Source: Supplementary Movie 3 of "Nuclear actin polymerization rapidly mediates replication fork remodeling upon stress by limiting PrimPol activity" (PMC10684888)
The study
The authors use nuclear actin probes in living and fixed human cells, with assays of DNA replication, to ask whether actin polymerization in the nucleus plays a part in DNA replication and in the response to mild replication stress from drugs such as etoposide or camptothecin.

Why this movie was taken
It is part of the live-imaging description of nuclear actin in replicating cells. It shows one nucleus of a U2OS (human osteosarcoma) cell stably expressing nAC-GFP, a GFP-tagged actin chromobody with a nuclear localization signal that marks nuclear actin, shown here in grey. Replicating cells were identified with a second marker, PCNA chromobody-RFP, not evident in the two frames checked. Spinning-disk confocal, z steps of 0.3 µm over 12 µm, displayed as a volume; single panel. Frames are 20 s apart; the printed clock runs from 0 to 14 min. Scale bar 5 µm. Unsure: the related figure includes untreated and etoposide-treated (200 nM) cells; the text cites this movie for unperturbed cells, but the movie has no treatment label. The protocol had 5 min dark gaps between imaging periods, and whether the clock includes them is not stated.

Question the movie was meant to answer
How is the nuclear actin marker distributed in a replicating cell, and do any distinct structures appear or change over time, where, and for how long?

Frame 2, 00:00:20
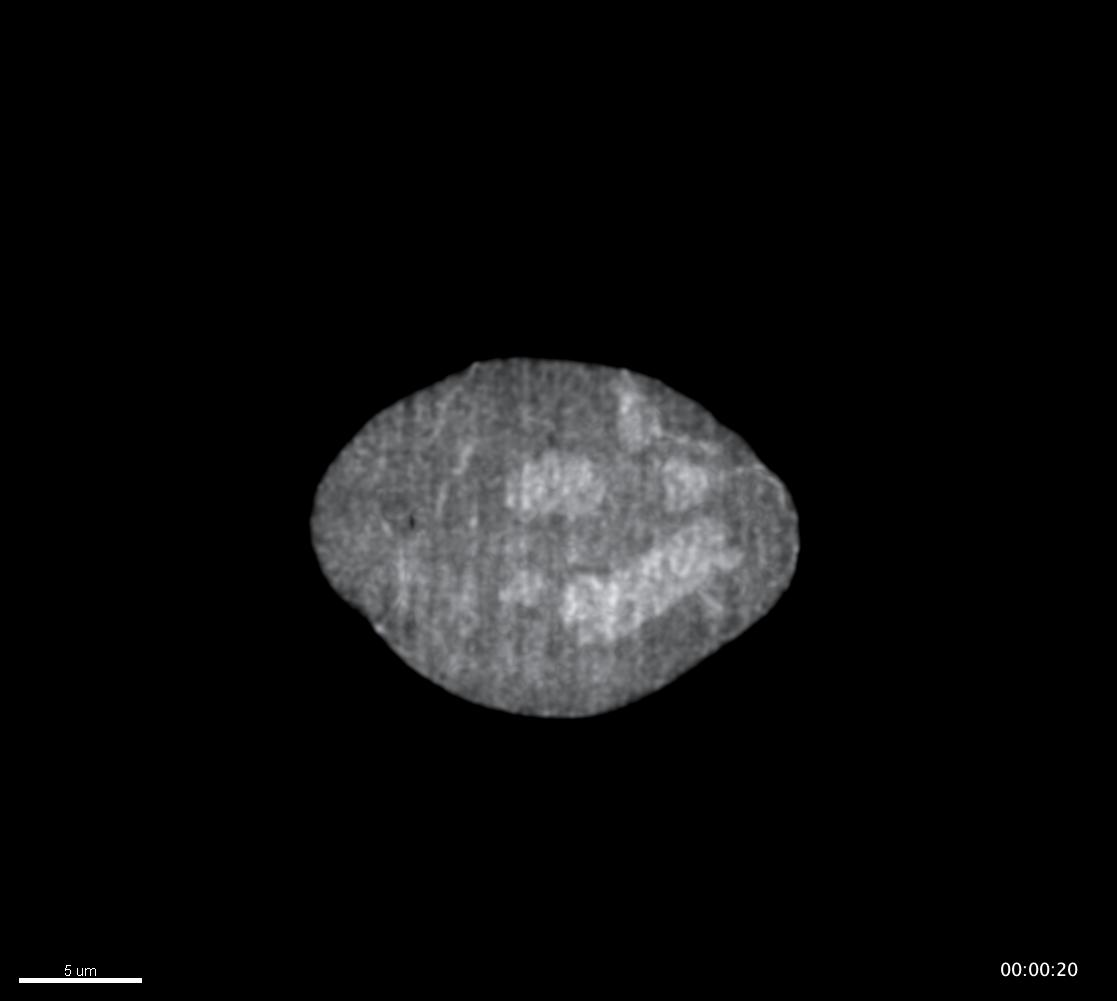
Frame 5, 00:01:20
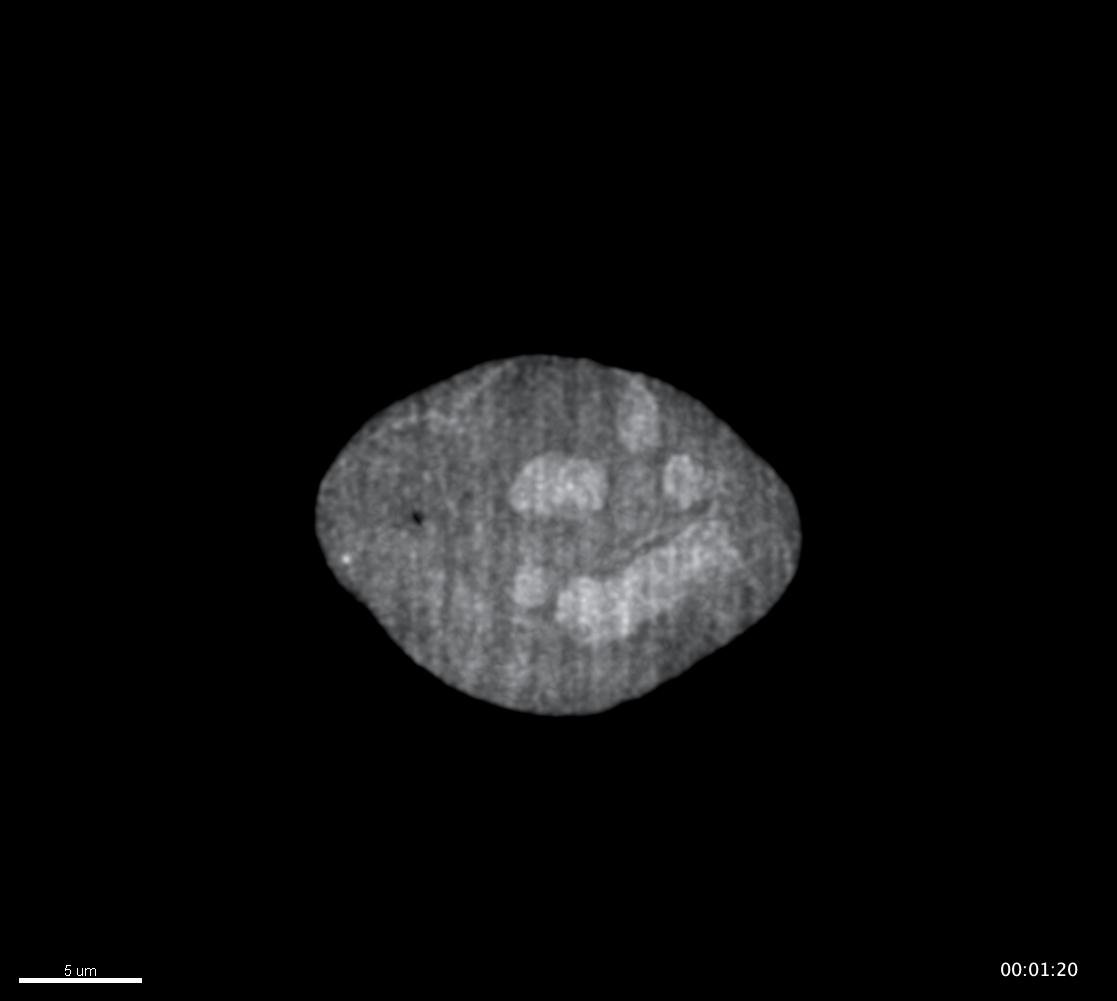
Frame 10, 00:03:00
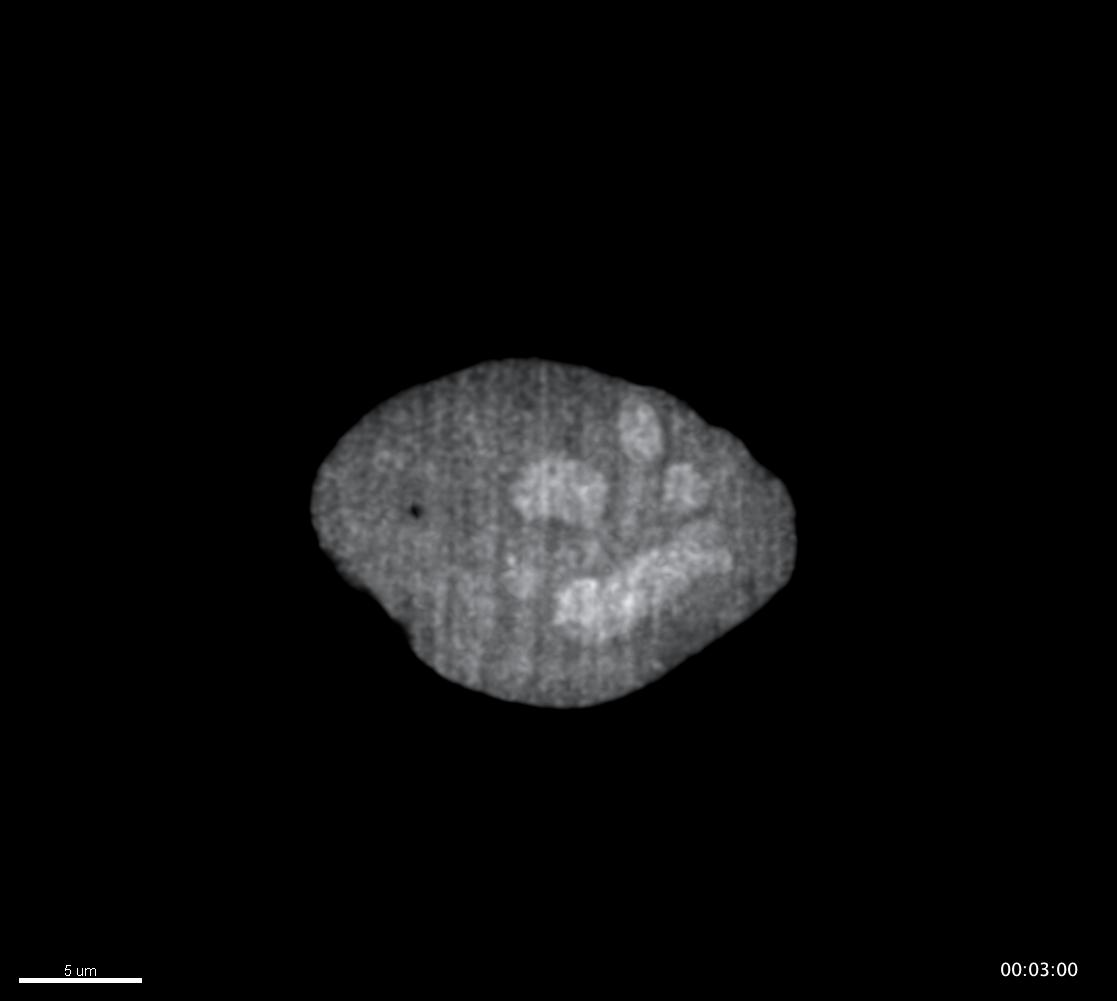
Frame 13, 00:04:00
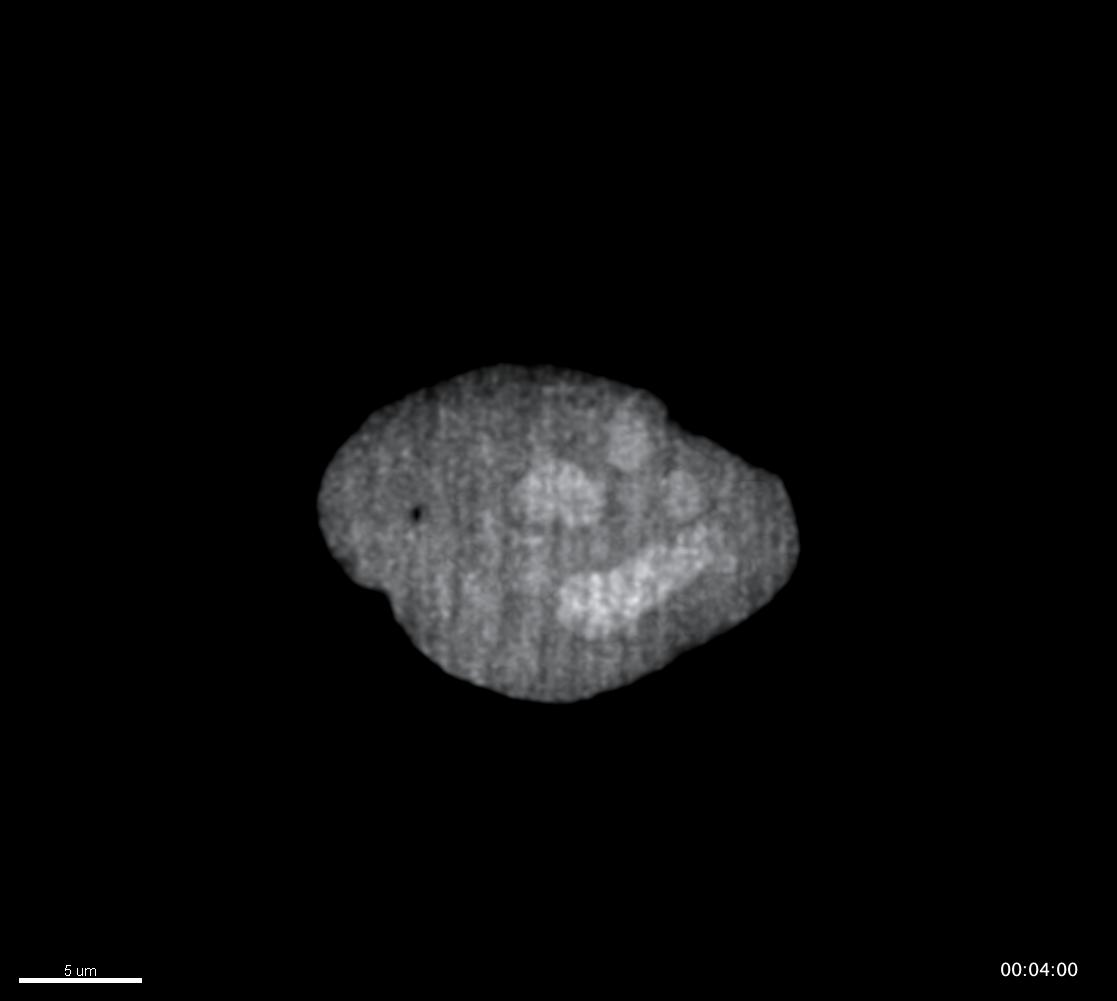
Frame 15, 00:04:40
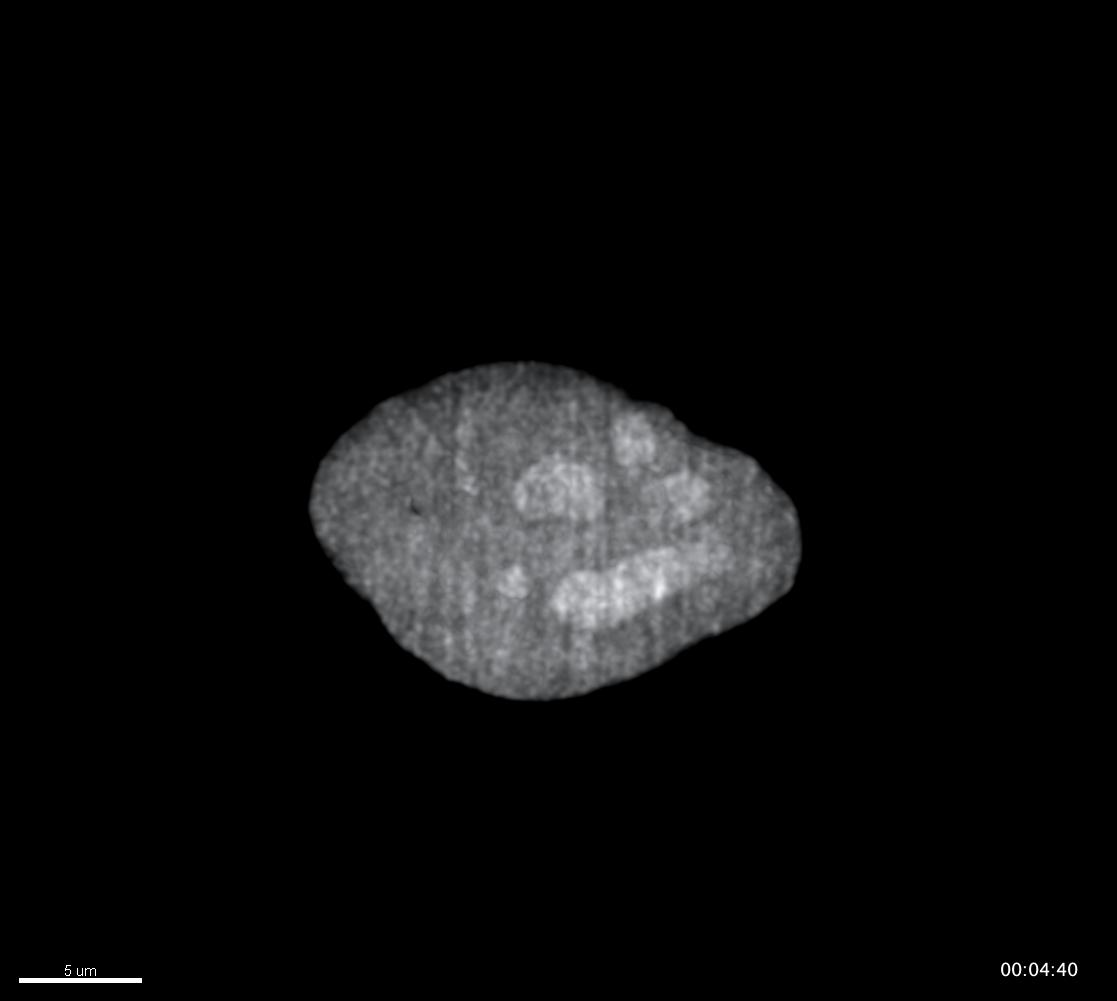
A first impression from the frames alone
Threads return to the same peripheral zones minutes apart, suggesting preferred assembly sites. Seen: in the zone above the middle nucleolus, threads or junctions appear at 01:20-02:00, 06:20 and 12:20. On the opposite flank they appear at 05:20, 07:20-07:40, 10:00 and 12:40, and the 05:20, 10:00 and 12:40 threads lie within roughly 2 µm of each other by eye, several nearly parallel to the border. My running notes called the sites scattered, which may hide this clustering. Inference: a lasting local feature, such as an envelope-bound nucleator, a chromatin channel or an anchored filament seed too short to see, could be reused. Alternatives: threads are easier to see away from bright nucleoli, or lie at a favoured depth. Few events make chance clustering possible.

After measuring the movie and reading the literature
Actin threads do not favour two nuclear sites
In one etoposide-treated nucleus, brief actin threads sometimes reappear near earlier ones, but not measurably more often than chance in the two edge zones that were suggested.

The test that would settle this, thread midpoints in three dimensions traced blind over several nuclei, cannot be run: there is one nucleus, shown as a projection. What follows is about that nucleus in two dimensions.

Short-lived actin threads do appear in both zones: lower-left in frames 17, 23-24, 31 and 39, and above the middle nucleolus in frames 5-7, 20 and faintly 38. After registration the threads of frames 17, 31 and 39 sit 0.9-1.8 µm apart and run 14-28 degrees from the border. That part of the description holds.

Preference for these zones is not supported. In 96% of random placements of 33 events, some three threads from separate times fall as close together. An automatic detector found 45 events with 50 close pairs against 56 expected, and zone counts of 5 vs 7.4 and 7 vs 5.9. Threads are not nearer the envelope than chance, and six of nine thread sites show no lingering signal; three (27, 31, 33) gave one low p value each, uncorrected. The test does flag recurrent dark features, probably the dark spot, and persistent rods in the mitotic-exit movie. It would usually miss a hotspot of about four events (17% power).

Evidence on the other side comes from my hand catalogue, which was not blind. It has more close pairs than chance (40 vs 27.4, p=0.026; across imaging periods 33 vs 21.8, p=0.024), and the upper zone leans high (8 vs 4.7, p=0.09). The pair excess comes mostly from the area between the nucleoli (7 events, 2.6 expected); without it, p=0.21. I treat that patch as a weak lead chosen after the fact. Faint threads are also easier to see in the two zones (59% and 57% recovery against 41% over nucleoli), which may have drawn the eye.

Supplementary Fig. 1e shows this same nucleus with etoposide added after the first frame, so nearly the whole movie is treated. Methods describe 5 min dark gaps; jumps at 14/15 and 28/29 suggest that the clock leaves them out (inference).

The source paper reports the threads, their length, number and brief lifetime, but not, in what I read, where they recur. The nearest paper, PMC11325199, tracks replication sites on such filaments, not reused assembly sites. Envelope nucleation is known for calcium signals but is untested here. Conclusion: threads and proximity confirmed; preferred peripheral sites not supported; chance, helped by visibility, about 75% likely.

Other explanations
1. Better visibility away from nucleoli. For: injected lines of amplitude 25 are recovered in 59% (upper) and 57% (lower-left) against 41% over nucleoli, 43% in the centre and 44% on the right. Against: nearly gone at amplitude 35. As a contributor to the impression (not exclusive with chance): 40%.
2. Reused envelope-bound nucleator or anchored seed. For: INF2/SUN2 nucleation at the inner nuclear membrane is known after calcium; footprint 31 scored slightly high. Against: no peripheral bias, no significant excess in either named zone, differing angles. No nucleator is marked, so mechanism is untested. About 5%.
3. Favoured region between the nucleoli, not the claimed zones. For: 7 vs 2.6 in the hand catalogue, p=0.014; 6 vs 2.9 in the automatic one; footprint 33 p=0.03. Against: region drawn after seeing the data, unblinded, bordered by nucleoli, crossed by stripes, beside a small bright body that fades in and out. About 10%.
4. Stripes, noise or registration error. For: 15 dark vs 64 bright detections. Against: the main threads are plain in raw frames. About 5%.
5. One thread lasting or drifting unseen. Against: no thread at the lower-left sites in frames 16, 22, 25, 30, 32, 38 and 40; frame 18 shows only a faint remnant. About 5%.

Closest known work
Nearest: PMC11325199 (opened, passages). Same probes, U2OS, 200 nM etoposide, registered movies; follows PCNA foci on filaments and discusses movement to the nuclear periphery. Differs: no test of reused assembly sites in the passages read.
PMC10684888 (source, opened): same threads; no preferred-site analysis.
PMC6872576 (opened, passages): calcium-induced filaments start from the nuclear envelope through INF2; different stimulus.
PMC11549082 (opened, passages): SUN2-INF2 at the envelope in calcium-triggered nuclear actin; different stimulus.
PMC4577826 (opened, passages): DNA-damage filaments, including long nucleoplasmic and nucleolus-associated ones; different damage, slower.
PMC509406 (abstract only): emerin caps actin pointed ends.
Left as new: nothing established; only an unreplicated hint of a central patch.

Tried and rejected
First detector with a fixed short filter gave only 10 events at z>6; replaced by a destriped two-length filter.
Injection at amplitude 14 recovered 1.5%, so that visibility map was rough; the flat null agreed, and injection was repeated at realistic amplitudes, but the clustering test was not rerun with the new map.
Nearest-neighbour distance has low power for one hotspot (5-33%), so the pair count was preferred. In the hand catalogue mean nearest-neighbour distance exceeded chance (1.78 vs 1.38 µm), partly because neighbours were merged when cataloguing.
Depth and thread orientation were not testable or not tested against chance.

